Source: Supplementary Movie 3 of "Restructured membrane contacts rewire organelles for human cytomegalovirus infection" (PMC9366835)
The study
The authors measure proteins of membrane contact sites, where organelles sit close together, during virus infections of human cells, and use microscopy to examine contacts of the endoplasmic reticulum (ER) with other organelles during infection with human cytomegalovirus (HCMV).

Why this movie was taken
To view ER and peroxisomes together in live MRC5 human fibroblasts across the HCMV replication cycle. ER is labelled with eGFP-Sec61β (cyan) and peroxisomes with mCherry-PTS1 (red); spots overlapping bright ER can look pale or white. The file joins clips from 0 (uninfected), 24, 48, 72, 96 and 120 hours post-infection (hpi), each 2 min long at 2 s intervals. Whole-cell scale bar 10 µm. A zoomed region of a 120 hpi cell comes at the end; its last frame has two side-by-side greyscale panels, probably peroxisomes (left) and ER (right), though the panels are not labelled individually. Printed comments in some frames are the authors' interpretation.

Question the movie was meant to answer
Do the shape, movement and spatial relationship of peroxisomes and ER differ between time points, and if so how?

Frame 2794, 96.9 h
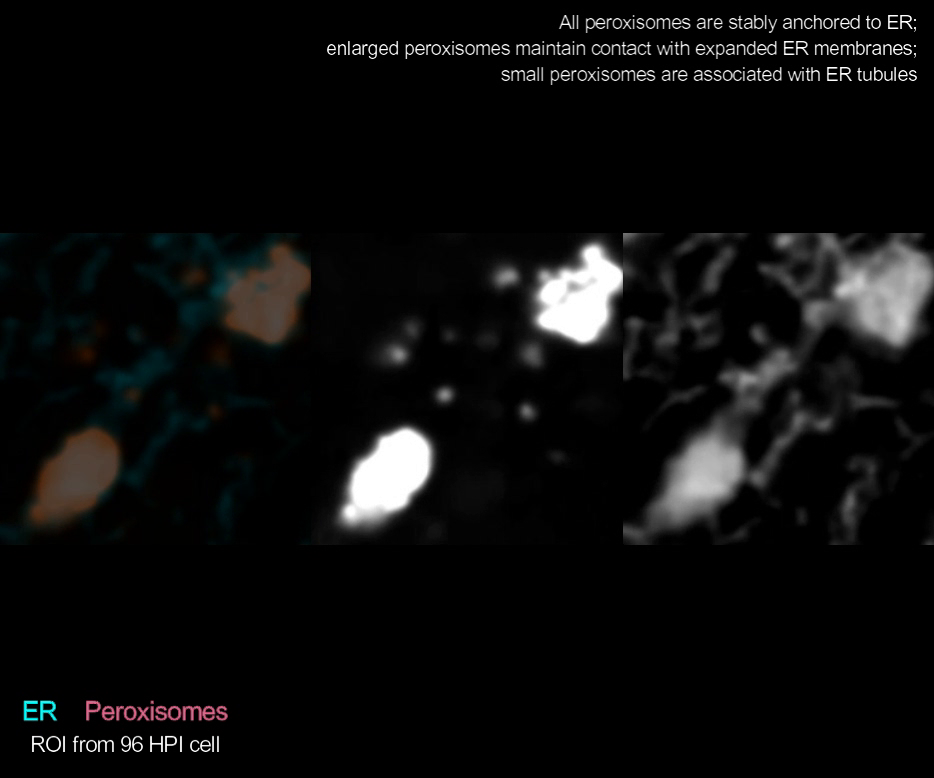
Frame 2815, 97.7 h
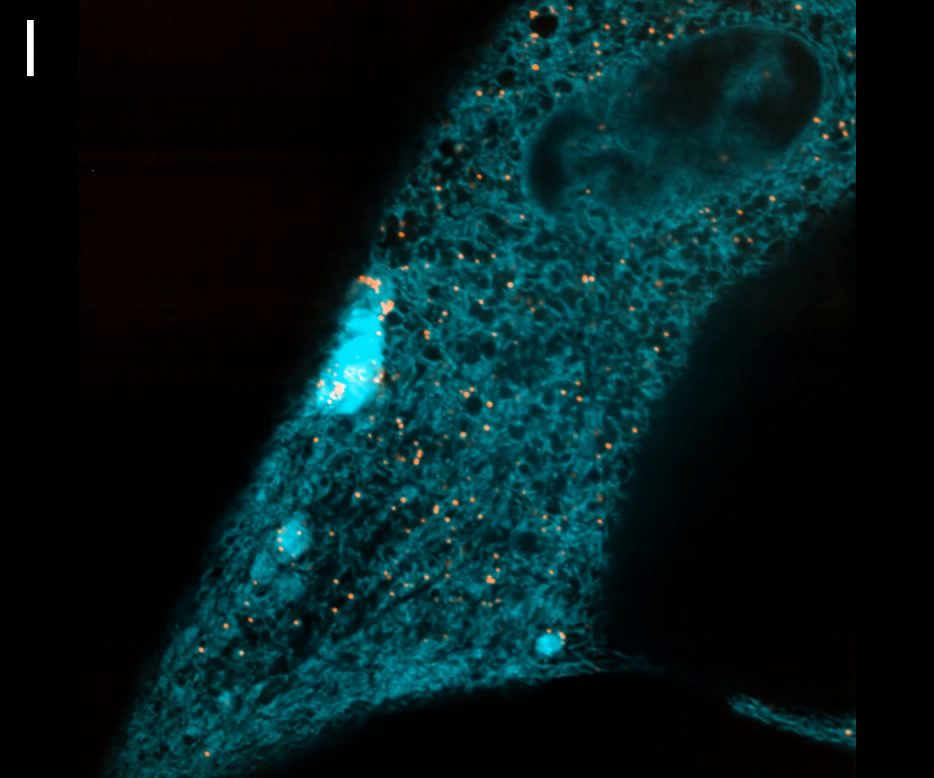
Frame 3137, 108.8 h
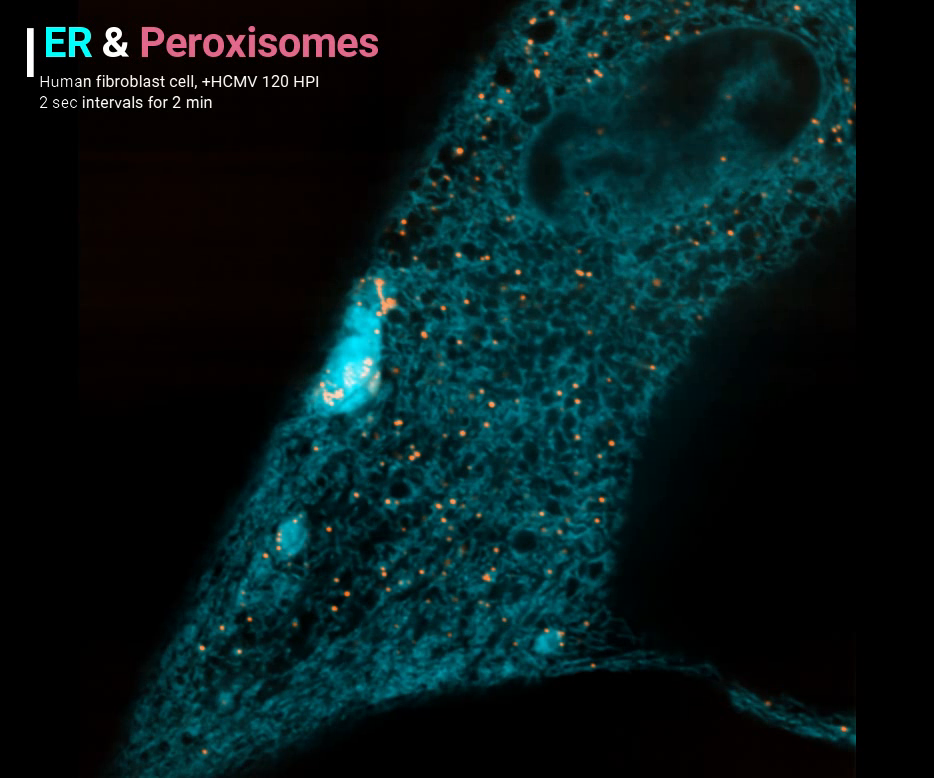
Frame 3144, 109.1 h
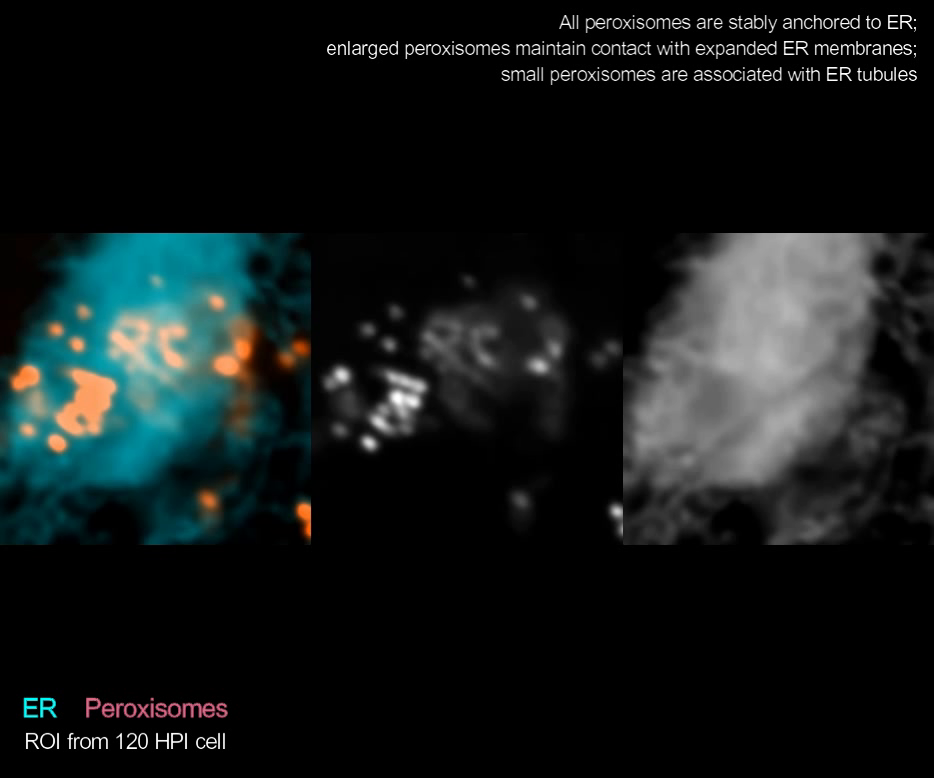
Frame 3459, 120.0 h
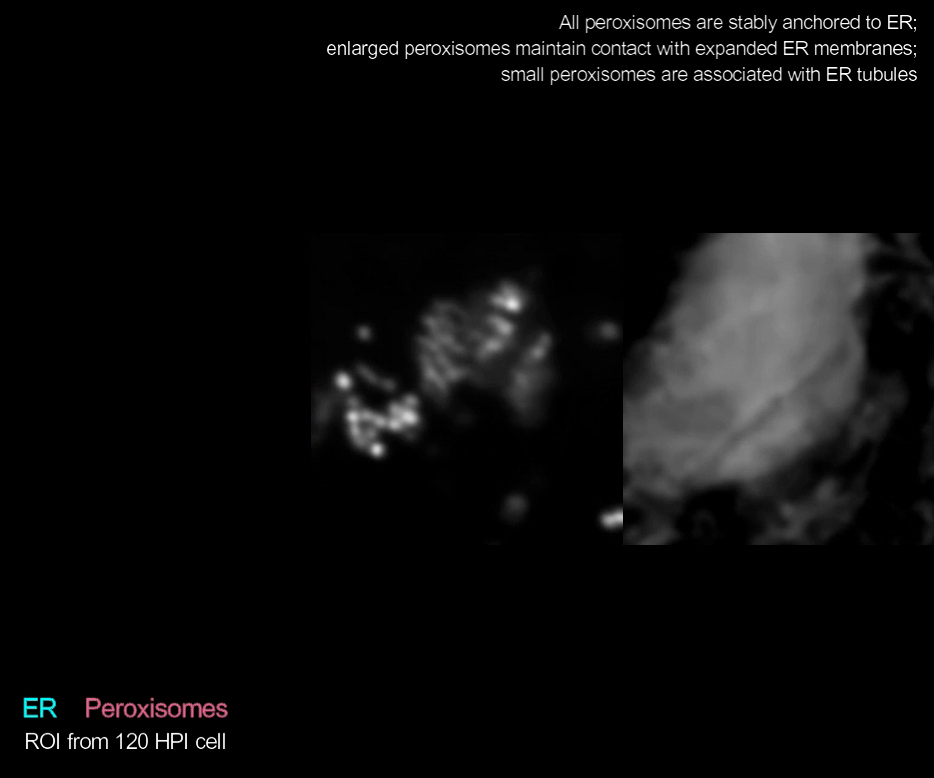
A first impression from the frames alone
Apparent giant peroxisomes at 120 hpi are made partly by display saturation over moving packed groups. In the combined panel the groups look like solid or perforated bodies more than 1 µm wide. In the PTS1 panel at the same moments they resolve into rods, spots and beads that change arrangement within two minutes. Some apparent enlargement may therefore be clustering. At 96 hpi even the PTS1 panel is saturated, so the smooth body there could hide similar structure. That extension is inference.

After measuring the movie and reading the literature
Some "giant" peroxisomes look like moving crowds
In the one cell shown in close-up five days after cytomegalovirus infection, two bright bodies that look solid or perforated in the colour overlay are seen, in the less amplified single-channel panel, to be partly resolved into small beads whose pattern changes within seconds; whether the beads are separate organelles was not tested.

What could not be tested comes first. Whether the beads are separate organelles needs bleaching, unsaturated raw data or EM; none is available here. Everything live rests on one 120 hpi cell with two groups.

Late in cytomegalovirus infection the source paper describes many small peroxisomes plus irregular 'enlarged' ones on dense ER, and argues that ACBD5 contacts expand their membranes. The first reader saw that in the close-up these bodies look solid mainly in the overlay.

That is confirmed for 2 of 2 groups. Overlay and PTS1 panels align exactly, but the overlay amplifies red about threefold and clips near grey 100. Thousands of overlay pixels are clipped, against at most 154 in the PTS1 panel. A typical largest lower body, 0.9 um2, contains five peaks. The upper body's saturated area swings from 0.12 to 2.56 um2.

The pattern also changes in time. Successive steps correlate at 0.58-0.59 in both groups; isolated spots start at 0.71-0.95, so the contrast is strong for two sets and modest for the third. About half of beads re-link at the next step, against 80% of isolated spots. The lower region keeps its signal within 4% over most of the clip while its outline changes.

Several measurements oppose a simple 'crowd' reading. Valleys are shallow. Methods mention AI denoising and deconvolution, and simulated smooth discs gave grain as strong as observed. Only the decay with time argues otherwise, and clearly only for the upper group; the lower group's unregistered correlation is low from the first step. The upper group's brightness follows isolated spots, r 0.84, so focus exaggerates its rearrangement. The 72 hpi body has a smooth part, and fixed PEX14 images show rings, so some real expansion is likely.

The reader's 96 hpi extension was inference. The movie there is heavily clipped, but Supplementary Fig. 13A appears to print the same two bodies with beads visible, and Fig. 5C's body is mottled. The text read does not discuss either.

So display saturation is seen; real subunits are probable (70-75%); separate peroxisomes are an even bet. The consequence is a caution: object counting in the source may merge touching peroxisomes, and static contact of a group need not mean static members. It does not overturn ACBD5 dependence. The nearest opened paper is the source itself; the key 2018 study could not be opened, nor Fig. 6, as calls ran out.

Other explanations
Estimates overlap, since causes can combine. (1) Deconvolution or AI-denoise break-up of a smoother body: main cause ~25%. For: Methods say Denoise.ai and 3D deconvolution 'where applicable', so use on this clip is unknown; simulated solid discs gave grain contrast 0.10-0.27, overlapping the data; bead spacing is near resolution. Against: simulated grains show no decay with lag (0.38 then 0.37; 0.72 then 0.76), while upper decays 0.48, 0.35, 0.23, 0.17, 0.08; simulations with steady isolated spots (iso r 0.98 or more) gave weaker grain (0.10-0.16). The simulation was plain Richardson-Lucy on a static disc, not the authors' pipeline, and did not include a deforming body. (2) One continuous lobed or folded peroxisome or network: ~30%. For: shallow valleys, rods and bars, PEX14 rings and sheets. Against: fast regrouping with near-constant signal in the lower group; by eye only. (3) Focus or axial motion: main cause ~30% upper, ~5% lower; for, r 0.84 with isolated spots; against, lower signal is steady. (4) Splice or repeated-frame artefact: <3%; no duplicates after 3169. (5) Peroxisomes inside degradative bodies: ~10%, no marker, untested.

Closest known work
Nearest opened: PMC9366835 (source): same data, reads these as enlarged peroxisomes; its pictures partly show beads. Left as new: measured overlay gain and clipping, and step-to-step change inside two groups of one 120 hpi cell. PMC5294785 (opened, passages): ACBD5-VAPB contacts restrict peroxisome movement and support membrane expansion, with EM; no infection, no clusters discussed in returned passages. PMC9014249 (opened, passages): HCMV vMIA fragments peroxisomes; cites late growth and fission (Jean Beltran 2018, Federspiel 2020). PMC8759595 and PMC10410513: opened by word search, no match for 'cluster' or 'aggregat'. PMC4867596, PMC5958128, PMC5016101: seen in search only, not opened. PMC6195127 (Jean Beltran 2018): not in the open collection, so earlier HCMV ultrastructure is unchecked.

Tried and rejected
Shared-texture artefact: cross-channel texture correlation -0.07 upper, -0.35 lower, so the beads are not positive bleed-through of ER texture; but ER texture changes at a similar rate (lag 1: 0.64 and 0.58), which fits either real motion or processing. Whole-cell view as a less clipped 96 hpi record: also clipped. Peak count as organelle count: rejected, shallow valleys. Lower-box component count as splitting count: withdrawn, box includes loose spots. First simulation failed on an argument error and was rerun. Scale match at 48 hpi failed (r 0.79). The reader's refuter, half-bleach, needs a new experiment.

